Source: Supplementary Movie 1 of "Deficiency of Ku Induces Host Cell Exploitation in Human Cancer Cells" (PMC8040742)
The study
The authors conditionally delete XRCC6, the gene for the DNA-binding protein Ku70, in the human colorectal cancer cell line HCT116 and use live imaging and confocal microscopy to study the behaviour of the cells.

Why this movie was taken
To track individual Ku70-null cells among their neighbours. Ku70 f/– cells were treated with 10 nM 4-hydroxytamoxifen for 5 days to delete the remaining Ku70 copy. Two labelled populations were mixed 1:1 one day before imaging: one with green nuclei and membranes (H2B-EGFP, Palm-EGFP), the other red (H2B-mRFP, Palm-tdTomato). There was no drug selection; the nuclear signal dominates and the membrane label is visible in only a small fraction of cells. Left panel: phase contrast; right panel: the same field with green and red fluorescence overlaid. The yellow arrow follows one cell chosen by the authors. Nikon BioStation IM, one image every 5 min for about 48 h; printed clock appears to be h:min:s. Scale bar 25 µm.

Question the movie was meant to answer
How do Ku70-null cells, in particular the arrowed one, move and interact with neighbouring cells over two days?

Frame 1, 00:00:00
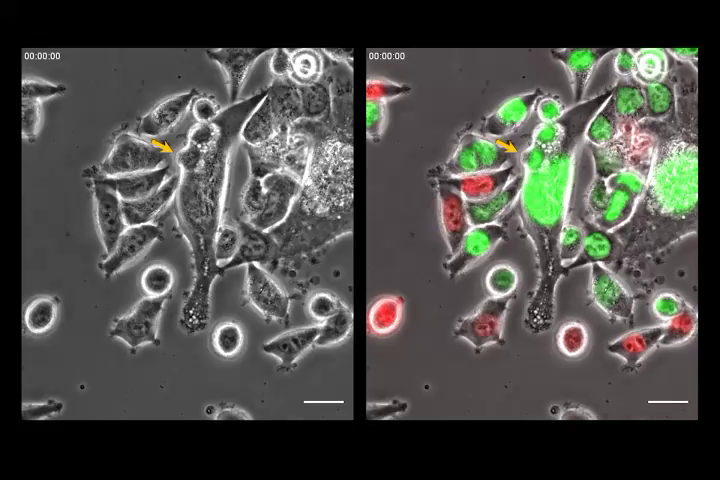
These are HCT116 colorectal epithelial cells losing Ku70, which with Ku80 forms the ring that binds broken DNA ends, starts non-homologous end joining and helps protect telomeres. In other work, HCT116 cells without Ku80 lost telomeric DNA and viability, whereas a conditional Ku70 knockout in another human line lost viability without clear telomere shortening (PMC10374653), so the cause of death is unsettled. Five days of 4-hydroxytamoxifen should have left most cells without the gene, though residual protein may vary. Mixing H2B-EGFP and H2B-mRFP cells lets the movie test how damaged cells move, contact, fuse with or enter one another.

The culture already looks stressed and uneven. Small spindle or polygonal cells lie beside greatly enlarged ones. The arrow marks a small EGFP-positive cell or lobe at one end of an elongated giant, whose EGFP-filled region is roughly 30 by 45 µm, against about 15 µm for ordinary nuclei. A second small EGFP-positive body lies just beyond it; both push out the giant's margin, which curves around them, and phase-bright vacuoles lie between them. They could be cells enclosed by the giant, cells lying against it, or lobes of it, since all share one label. The giant's size suggests polyploidy from replication without division, although saturation and membrane label may exaggerate nuclear size; a second giant, granular and EGFP-filled, lies farther off. Between the two giants, a group with curved boundaries around several nuclear profiles may be a cell inside a cell, overlapping cells, or a multilobed nucleus. Scattered rounded cells may be mitotic, loosely attached or dying.

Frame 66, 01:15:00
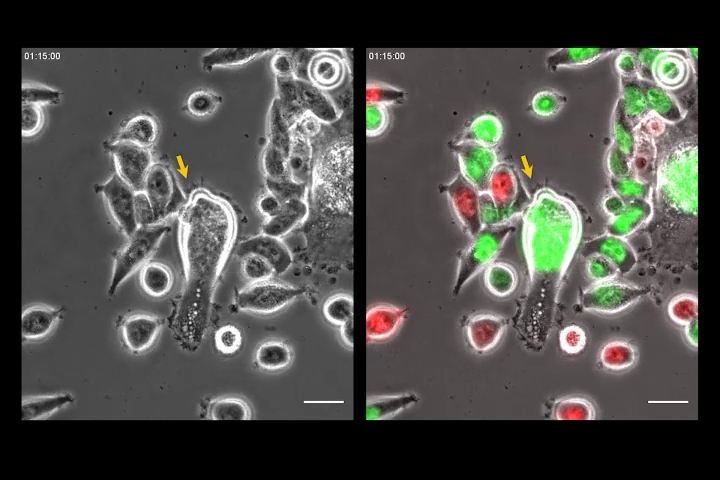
The giant cell has pulled free of its neighbours and become polarised, its rear retracting toward a spreading front. Its long upper process stays anchored through 35 min, then lets go by 50 min; the body shortens into a phase-bright, rounded rear, while the opposite process widens, advances about 10 µm and acquires a fringed margin. Slow tension followed by sudden recoil suggests actomyosin contraction breaking rear adhesions, so this Ku70-depleted cell still has a working motility machinery despite its enlarged EGFP-filled region.

The two small EGFP-positive bodies at that end, including the arrowed one, sink into the giant's rounded rear as it contracts, and the bulges they made in its margin flatten. This fits small cells already enclosed by the giant, but overlap or infolding nuclear lobes carrying the same label remain possible; a rounded EGFP cell just above stays behind as a separate cell.

In the neighbouring cluster, the supposed cell-in-cell has loosened into several distinct cells, so overlap now seems likelier there. One H2B-mRFP cell below becomes compact, bright and phase-refractile, either dying or in mitosis.

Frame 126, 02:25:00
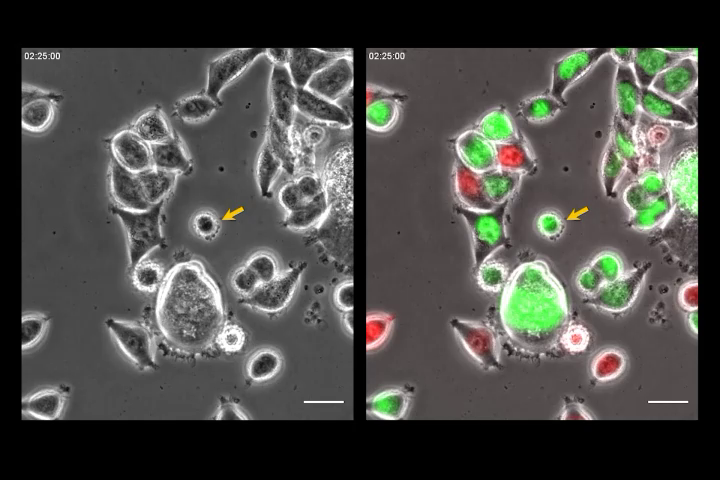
The giant cell crawls on and leaves the arrowed cell behind as a separate, EGFP-positive body. The small cell appears at the giant's retracting rear at 01:35, touches only its tip by 02:00 and is free by 02:10. It barely moves afterwards, so the giant's departure does most of the separating. A neighbour's thin process reaches this site until 01:55, then retracts by 02:00, and may have helped hold the cell.

This weakens my earlier reading of lasting enclosure. Release from an invagination, simple uncovering, or budding of a nucleated fragment from the polyploid giant all fit, and the shared label cannot distinguish them. A dim EGFP-positive lobe still sits in the giant's rear.

The giant rounds up, drawing its long process into a broad, fringed front. The released cell roughens at its edge, either re-spreading or blebbing. The refractile H2B-mRFP cell now blebs without having divided, favouring death over mitosis.

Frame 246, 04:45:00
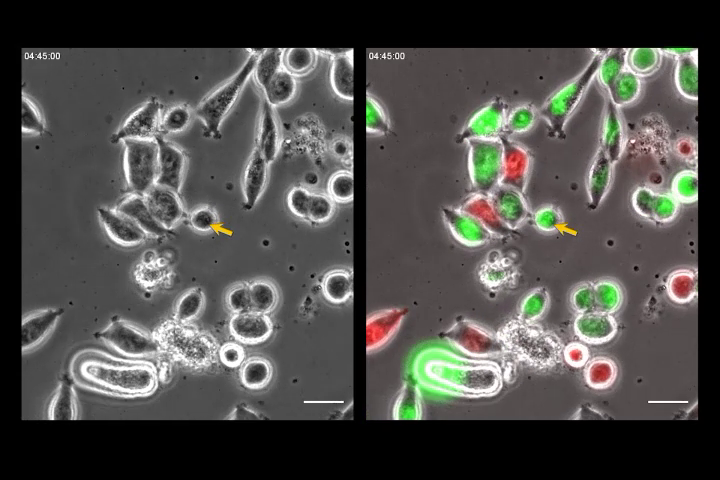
The giant cell gives off a second small EGFP-positive cell, then breaks down. The dim lobe at its rear bulges out by 03:10, is free by 03:35 with a nucleus-like EGFP signal, and has begun to elongate by 04:45, so it is probably a viable cell. Two such releases make passive uncovering less likely, but budding and escape of an enclosed cell still look alike.

Loss of adhesion comes first: the giant's fringed front withdraws and it is spherical by 03:55. It then ruptures or blebs violently by 04:20, leaving a granular mass almost without EGFP beside a smooth, refractile sausage carrying bright EGFP, blurred as if lifted off the substrate. This could be extruded nuclear content and cytoplasm, or a surviving fragment. Mitotic catastrophe is possible, but no condensed chromosomes show.

The arrowed cell smooths and survives; a cluster neighbour now touches it. The rounded EGFP cell below that cluster blebs, fragments and dims, consistent with death.

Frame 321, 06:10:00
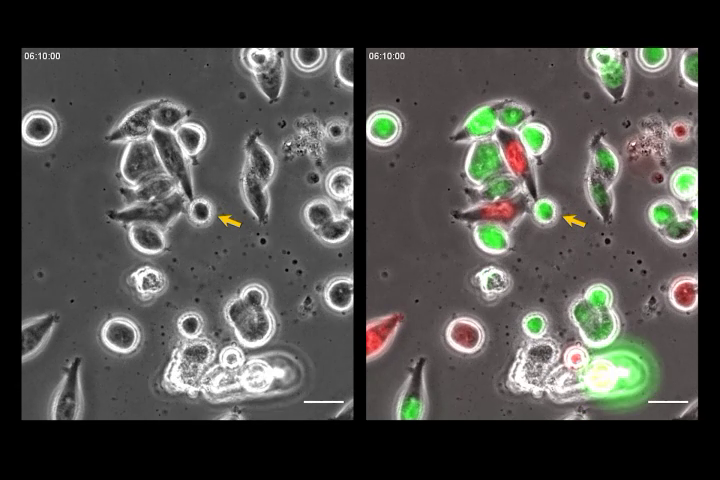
The arrowed cell proves adhesive and contractile. Until 05:25 it flattens into an angular shape with small pointed attachments, broadening its contact with the EGFP neighbour; by 06:00 it is elongated and tucked against the cluster, then rounds up within 10 min at the tip of an H2B-mRFP cell. Such fast rounding probably means lost substrate adhesion under cortical tension. Mitosis is possible, but no condensed chromosomes are resolved. Its outline stays distinct, so this is contact, not entry.

The giant's EGFP-filled sausage swings about half a turn around the granular mass, apparently still tethered to it. I now favour one dying cell whose contents moved into a huge bleb, rather than separate fragments. Overlap with an H2B-mRFP cell mixes the signals without showing fusion.

The second released cell rounds but keeps its EGFP. Three EGFP neighbours compact, two dim ones now within nearly one outline, suggesting tight adhesion, overlap or fusion. A spindle cell also retracts to its lower end, rounding against the cluster.

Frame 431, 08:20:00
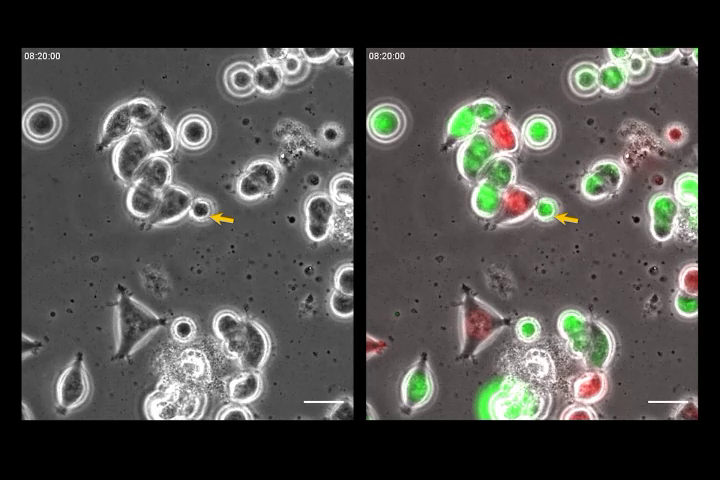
The arrowed cell makes a broad but reversible contact with the lower H2B-mRFP cell. It presses in from 06:35, flattens along the neighbour by 07:15 and is tucked so closely against it at 07:40 to 07:55 that their boundary nearly disappears. By 08:20 it is round again at the neighbour's tip. The labels never blend and one EGFP nucleus persists, which suggests adhesion, overlap or incomplete entry and argues against fusion. With no division after two hours, its earlier rounding was probably not mitosis.

Rounding is not a death signal by itself: a rounded H2B-mRFP cell below spreads into a triangle held at three pointed adhesions. Meanwhile the blebbing EGFP cell collapses into a flat ghost by 06:35, and the refractile H2B-mRFP cell beside the giant loses contrast and label around 07:15, indicating membrane rupture. The giant's granular part spreads into debris while its EGFP-bright bleb keeps swinging and shortens, still apparently tethered.

The dim EGFP pair separates again, weakening my fusion suggestion.

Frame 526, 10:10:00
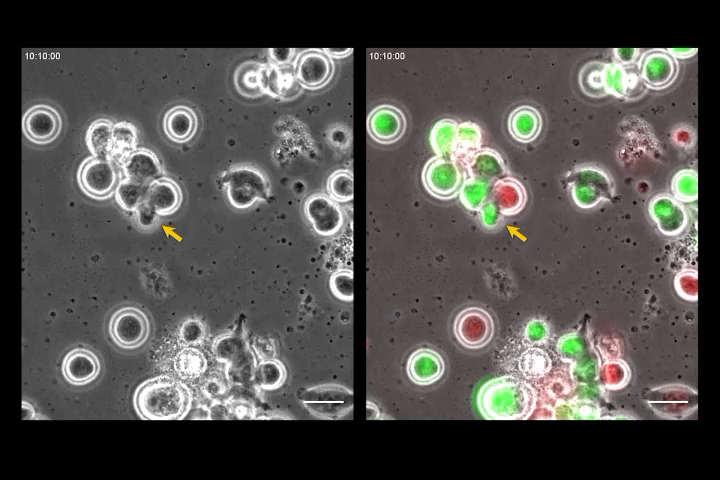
The arrowed cell migrates along its H2B-mRFP neighbour instead of leaving it. It slides from the neighbour's tip to its lower side by 09:20, then elongates from 09:55 and wedges its narrowed EGFP nucleus into the cleft beside an EGFP cell. Such nuclear deformation suggests active squeezing, though compression as the cluster contracts is also possible. Its outer end stays exposed, so entry is not shown.

Detachment spreads among its neighbours. The triangular H2B-mRFP cell releases its adhesions, becoming a spindle by 08:55 and a sphere by 09:20; several EGFP cells also round up. The cluster's upper H2B-mRFP cell rounds by 09:35, then blebs violently by 09:55 as its compact nuclear label disperses, probably apoptosis or another lytic death. Its EGFP neighbours persist, so death is cell by cell.

In a different dim EGFP pair, spindle-shaped cells earlier and now just outside the arrowed cell's cluster, one cell caps the other as a crescent with pointed attachments. This resembles early engulfment, but overlap fits equally well. The giant's EGFP-bright remnant swells into a smooth sphere, consistent with failing volume control.

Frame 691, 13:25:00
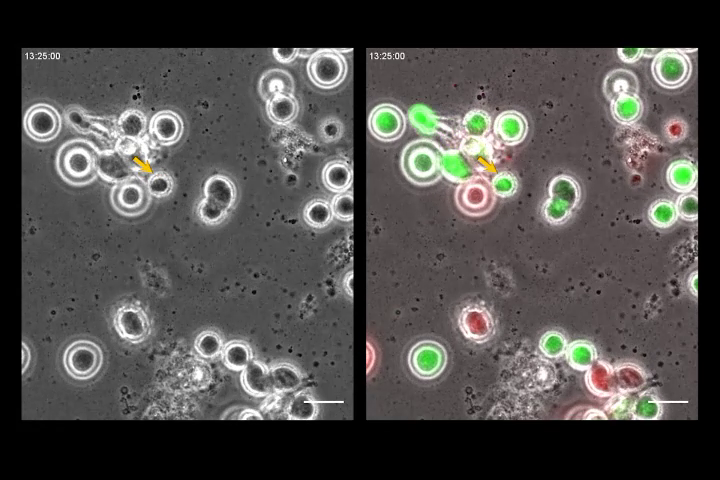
The arrowed cell crosses the full width of its H2B-mRFP neighbour and emerges as a separate cell. It backs out of the cleft and rounds by 10:40, staying on one side of the neighbour until 11:15. It then lies within the neighbour's outline from 11:50 to 12:20, reaches the opposite edge by 12:50 and is a round, EGFP-positive sphere there by 13:25. The H2B-mRFP cell stays intact but blurs, as though lifted off the substrate, so the small cell probably passed beneath it. Transient entry followed by escape cannot be excluded, but the unmixed nuclear labels argue against fusion. The neighbour's own drift contributes to the crossing.

An EGFP cell still leaves the cluster by 13:25, stretched from it by thin retraction fibres, so some motility persists. The upper H2B-mRFP cell disintegrates, confirming death. The giant's swollen EGFP remnant disappears between 11:15 and 11:50, by rupture or detachment. The dim pair becomes a two-lobed doublet, weakening engulfment there.

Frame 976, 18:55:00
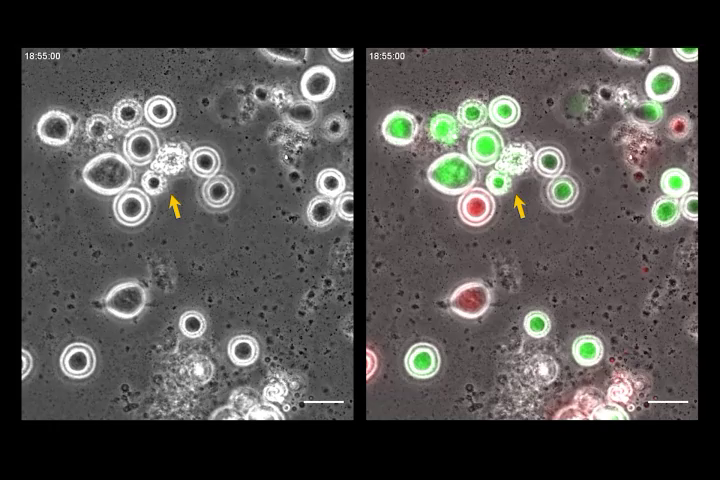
The arrowed cell now appears to enter an EGFP neighbour and come out again as that host fails. It wedges between two EGFP cells by 14:20, presses into the dimmer one by 15:15, lies within its margin by 16:05 and shares a single smooth, round outline from about 17:35 to 18:10. Within five minutes, by 18:15, that outline is gone: a small, rounded cell with a compact EGFP nucleus sits beside a host that has just begun to bleb and is a refractile, boiling mass soon after. Gradual entry of an intact cell resembles entosis, in which the inner cell's actomyosin drives invasion. Release and host collapse come too close together to order, so a dying host may have freed the cell or its exit may have ruptured the host. Both cells carry the same label, so transient fusion, or a nucleated fragment of the dying host, remains possible, and the small cell's rough edge leaves its viability uncertain.

Death continues around it, with violent blebbing in the cluster at 14:20 and in lower H2B-mRFP cells by 17:05. Yet one EGFP cell with an enlarged nuclear signal spreads onto pointed adhesions at 17:05, so adhesion can recover. The crescent pair of dim EGFP cells separates into two by 14:20, further weakening engulfment there.

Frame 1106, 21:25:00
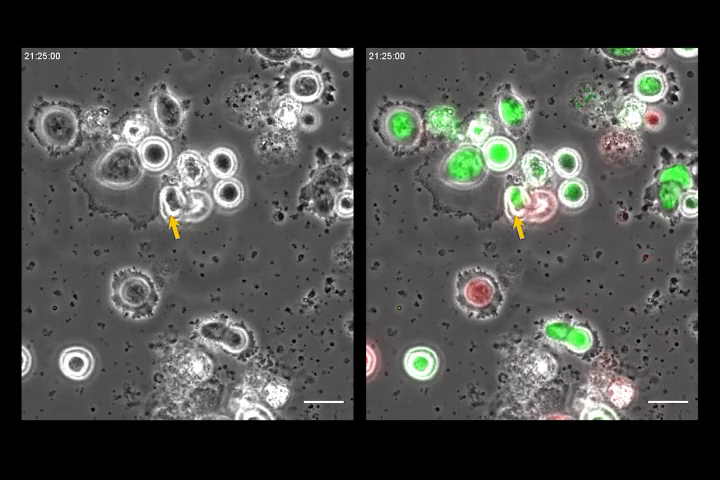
The arrowed cell is alive and invasive again, which answers my doubt about its viability and weakens the dying-fragment idea. Its rough edge smooths by 19:45; it flattens against the H2B-mRFP neighbour by 20:10, then lies within or across that cell's outline from 20:35 to about 21:15. By 21:25 they have swapped sides: the arrowed cell is elongated with its own EGFP nucleus, while the neighbour is blurred, with no compact nuclear signal. The neighbour may be dying or lifted off the substrate. Partial entry and exit, or crawling beneath it, both fit; the unmixed labels again argue against fusion.

Adhesion recovers across the field from about 19:30. It follows an abrupt break between 19:15 and 19:20, when fine debris vanishes from view and background haze in the mRFP channel, rising until then, drops and stays low. A medium exchange would explain all this, though refocusing may contribute; I was therefore too quick to treat the earlier widespread rounding as progressive detachment. Several cells grow fringed margins, and the large EGFP cell, its lobed nucleus suggesting polyploidy, spreads a broad lamella. The second cell released by the giant, rounded until now, elongates and by 21:25 presses flat against a larger EGFP cell. Death continues: a small EGFP cell above blebs by 21:05.

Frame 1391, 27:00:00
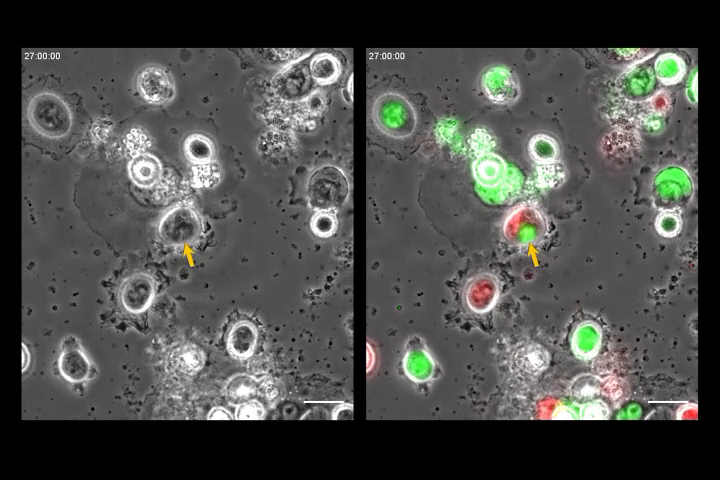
The arrowed cell now appears to lodge inside its H2B-mRFP neighbour and stay there, the strongest case yet for cell-in-cell invasion. It lies over or within the neighbour by 22:20, one smooth outline encloses both from about 22:40, and both nuclear signals show within it from about 23:15. The host then flattens and grows fringed adhesions, so I was wrong to suspect it was dying. Inside that outline the compact EGFP nucleus shifts from the centre to the upper side by 25:10 and the lower side by 27:00, beside an H2B-mRFP nucleus pushed into an irregular shape. Separate labels favour a mobile intact inner cell, as in entosis. However, no inner membrane or vacuole is clearly resolved, so a recent fusion with two unmixed nuclei remains possible.

The other cell released by the giant takes a similar path. It and the larger EGFP cell share an oval outline by about 22:35, two nuclear signals still split by a dark line, and contract into one body with a single compact EGFP signal by about 24:10. Entry, fusion and stacking all fit, because the labels match.

The large EGFP cell extends its thin lamella around the cluster. Recovery is uneven: one of the paired round EGFP cells breaks into blebs after 26:00.

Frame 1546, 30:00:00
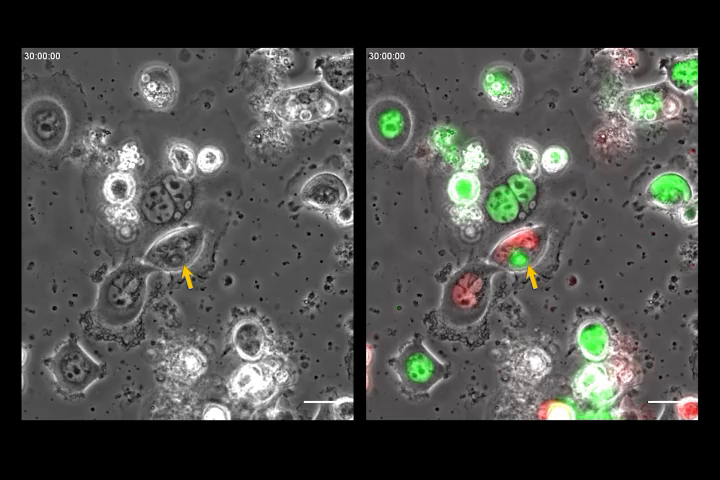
The arrowed cell stays lodged in its H2B-mRFP host while the host spreads, so carrying it does not stop the host from adhering. The host is rounded until 28:00, stretches into a lens with a thin lamella by 28:35, and touches its spreading H2B-mRFP neighbour. The compact EGFP nucleus shifts within the outline and by 30:00 sits in a notch of the host's nucleus, now bent around it. Such a crescent-shaped host nucleus is typical of cell-in-cell structures in other work. Nearly seven hours without label mixing further weakens fusion, since newly made histone usually reaches both nuclei of a fused cell. Still, no enclosing vacuole is clearly resolved.

The large EGFP cell's overlying rounded bodies shift aside, exposing two closely apposed nuclei with prominent nucleoli; what I called a lobed nucleus is probably binucleation, from failed cytokinesis or same-label fusion. The other paired round EGFP cell blebs by 28:00 and is shrunken and crumpled by 30:00, probably dying.

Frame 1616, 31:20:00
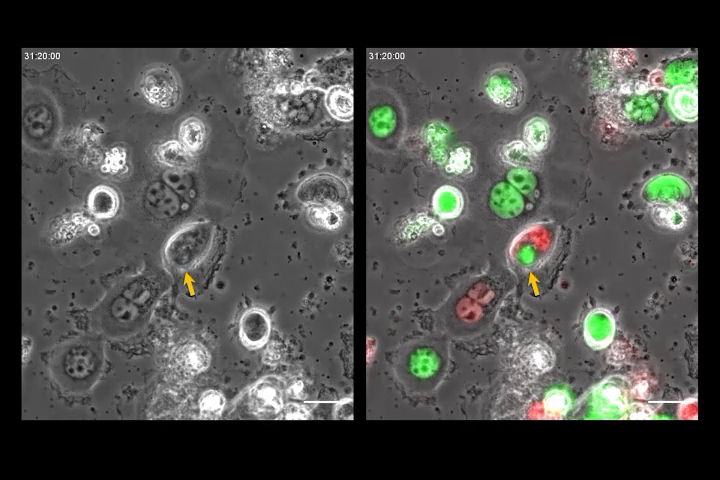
The arrowed cell rides along inside its H2B-mRFP host as the host reshapes, so the pair now behaves as one mechanical unit. By 30:30 the host pulls its narrow end away from its H2B-mRFP neighbour, then shortens from a lens into a teardrop while keeping a fringed lamella along one flank. The compact EGFP nucleus stays in the notch and ends nearer the host's lower end, with the host nucleus arched over its other side. It now moves much as the host turns and contracts, which suggests lodging rather than active crawling. The labels remain separate, but no vacuole wall is resolved, so a tightly overlying cell is not fully excluded.

The H2B-mRFP neighbour, its nucleus deeply cleft, reorients and extends back toward the host. The lower EGFP cell flattens from an angular, bright-edged form into a thin, fringed sheet, extending the adhesive recovery. The binucleate giant's nuclei stay apposed without merging.

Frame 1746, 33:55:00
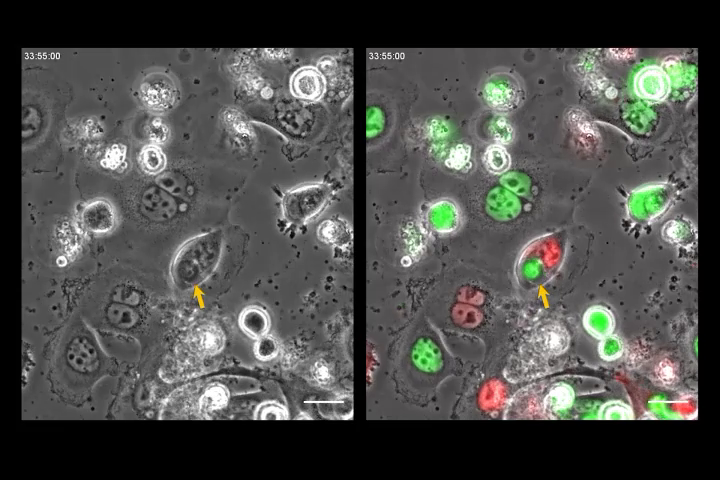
The arrowed cell stays lodged in its H2B-mRFP host for a further two and a half hours, and the association now looks stable. The host rests as a lens-shaped body with a thin lamella. The compact EGFP nucleus settles at its lower end, and by 33:55 a rounded phase boundary can be made out around it, with the host nucleus displaced to the other end. That boundary could be an inner cell's edge or a vacuole wall; a nuclear edge is not excluded. The labels still do not mix, again favouring cell-in-cell over fusion.

The rounded EGFP cell that merged outlines with the giant's second released cell nine hours ago now gives off a body again: a lobe shows by 31:45 to 31:50, the small body carries its own EGFP signal by 32:40, and at 33:55 two unequal EGFP-positive spheres touch. That history makes escape of the same inner cell, alive, the likeliest reading, a second entry and exit. Nuclear budding or unequal division cannot be excluded with one label, and no mitotic chromosomes show.

The domed EGFP cell separates from its dying companion and spreads onto pointed adhesions. The H2B-mRFP neighbour now shows two apposed nuclei, so its "cleft nucleus" was probably binucleation.

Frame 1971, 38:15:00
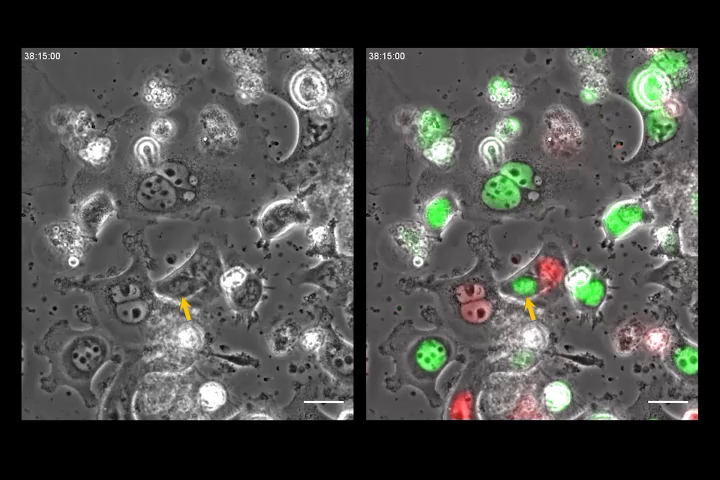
The arrowed cell and its H2B-mRFP host begin to rearrange, and stable enclosure now looks less certain. They remain a lens-shaped pair while the EGFP nucleus turns oval by about 35:40. By 36:30 the host nucleus is rounder and its notch has largely relaxed, so pressure between the nuclei has probably fallen, and from about 36:35 a thin phase-bright line lies between the two nuclei, perhaps the border of the inner cell. The pair then flattens into an angular sheet; by 38:15 the EGFP nucleus lies elongated in a tapered process pointing away from the host nucleus. The inner cell may be emerging and spreading, but a single spread cell containing two nuclei would look similar. About fifteen hours of separate labels still argue against fusion.

The larger cell of the EGFP doublet, beside the host, appears to divide. Refractile and round at 36:10, it stretches with a bar-shaped EGFP mass by 36:20, the mass splits into two of similar size by 36:25, and a phase-bright furrow separates them by 36:30. Such speed and symmetry suggest mitosis, although saturated EGFP hides the chromosomes; separation of two nuclei already inside it is less likely. From about 37:20 the furrow fades and both masses lie within one spreading, spiky outline, so cytokinesis may have failed. The smaller partner stays rounded and refractile, its edge now rough.

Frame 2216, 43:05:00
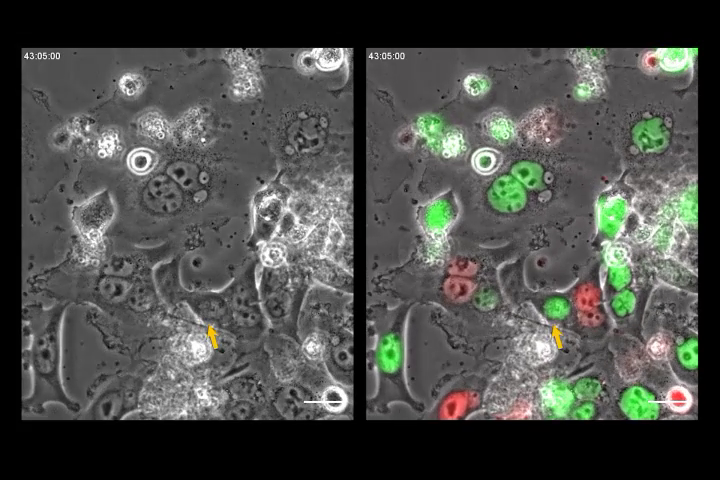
The arrowed cell and its H2B-mRFP host flatten together into one thin sheet, so the compact cell-in-cell arrangement has gone. The host nucleus is first bent around the EGFP nucleus again, from about 38:40 to 39:35, so the pressure between them returns before it eases. The nuclei then lie side by side and part by about 40:40, as the pair draws a smooth concave edge that deepens by 41:30, typical of a contractile sheet held between anchored points. By 43:05 the EGFP nucleus is round and well clear of the H2B-mRFP nucleus, which looks two-lobed with visible nucleoli. The inner cell has probably emerged and spread beside its host, but no border between them is resolved now, so a shared cytoplasm remains possible. About twenty hours without label mixing still weighs against fusion.

The EGFP cell that divided stretches out with its two nuclei distinct and close together; no border shows between them, so failed cytokinesis and two sister cells in contact both fit. A neighbouring EGFP cell crawls down to its refractile partner by 39:50, rounds by 41:30, then partly re-spreads. A dim EGFP cell migrates from the lower heap to the binucleate H2B-mRFP cell, and another EGFP cell spreads flat with a large, folded nucleus: motility outlasts abnormal nuclear architecture.

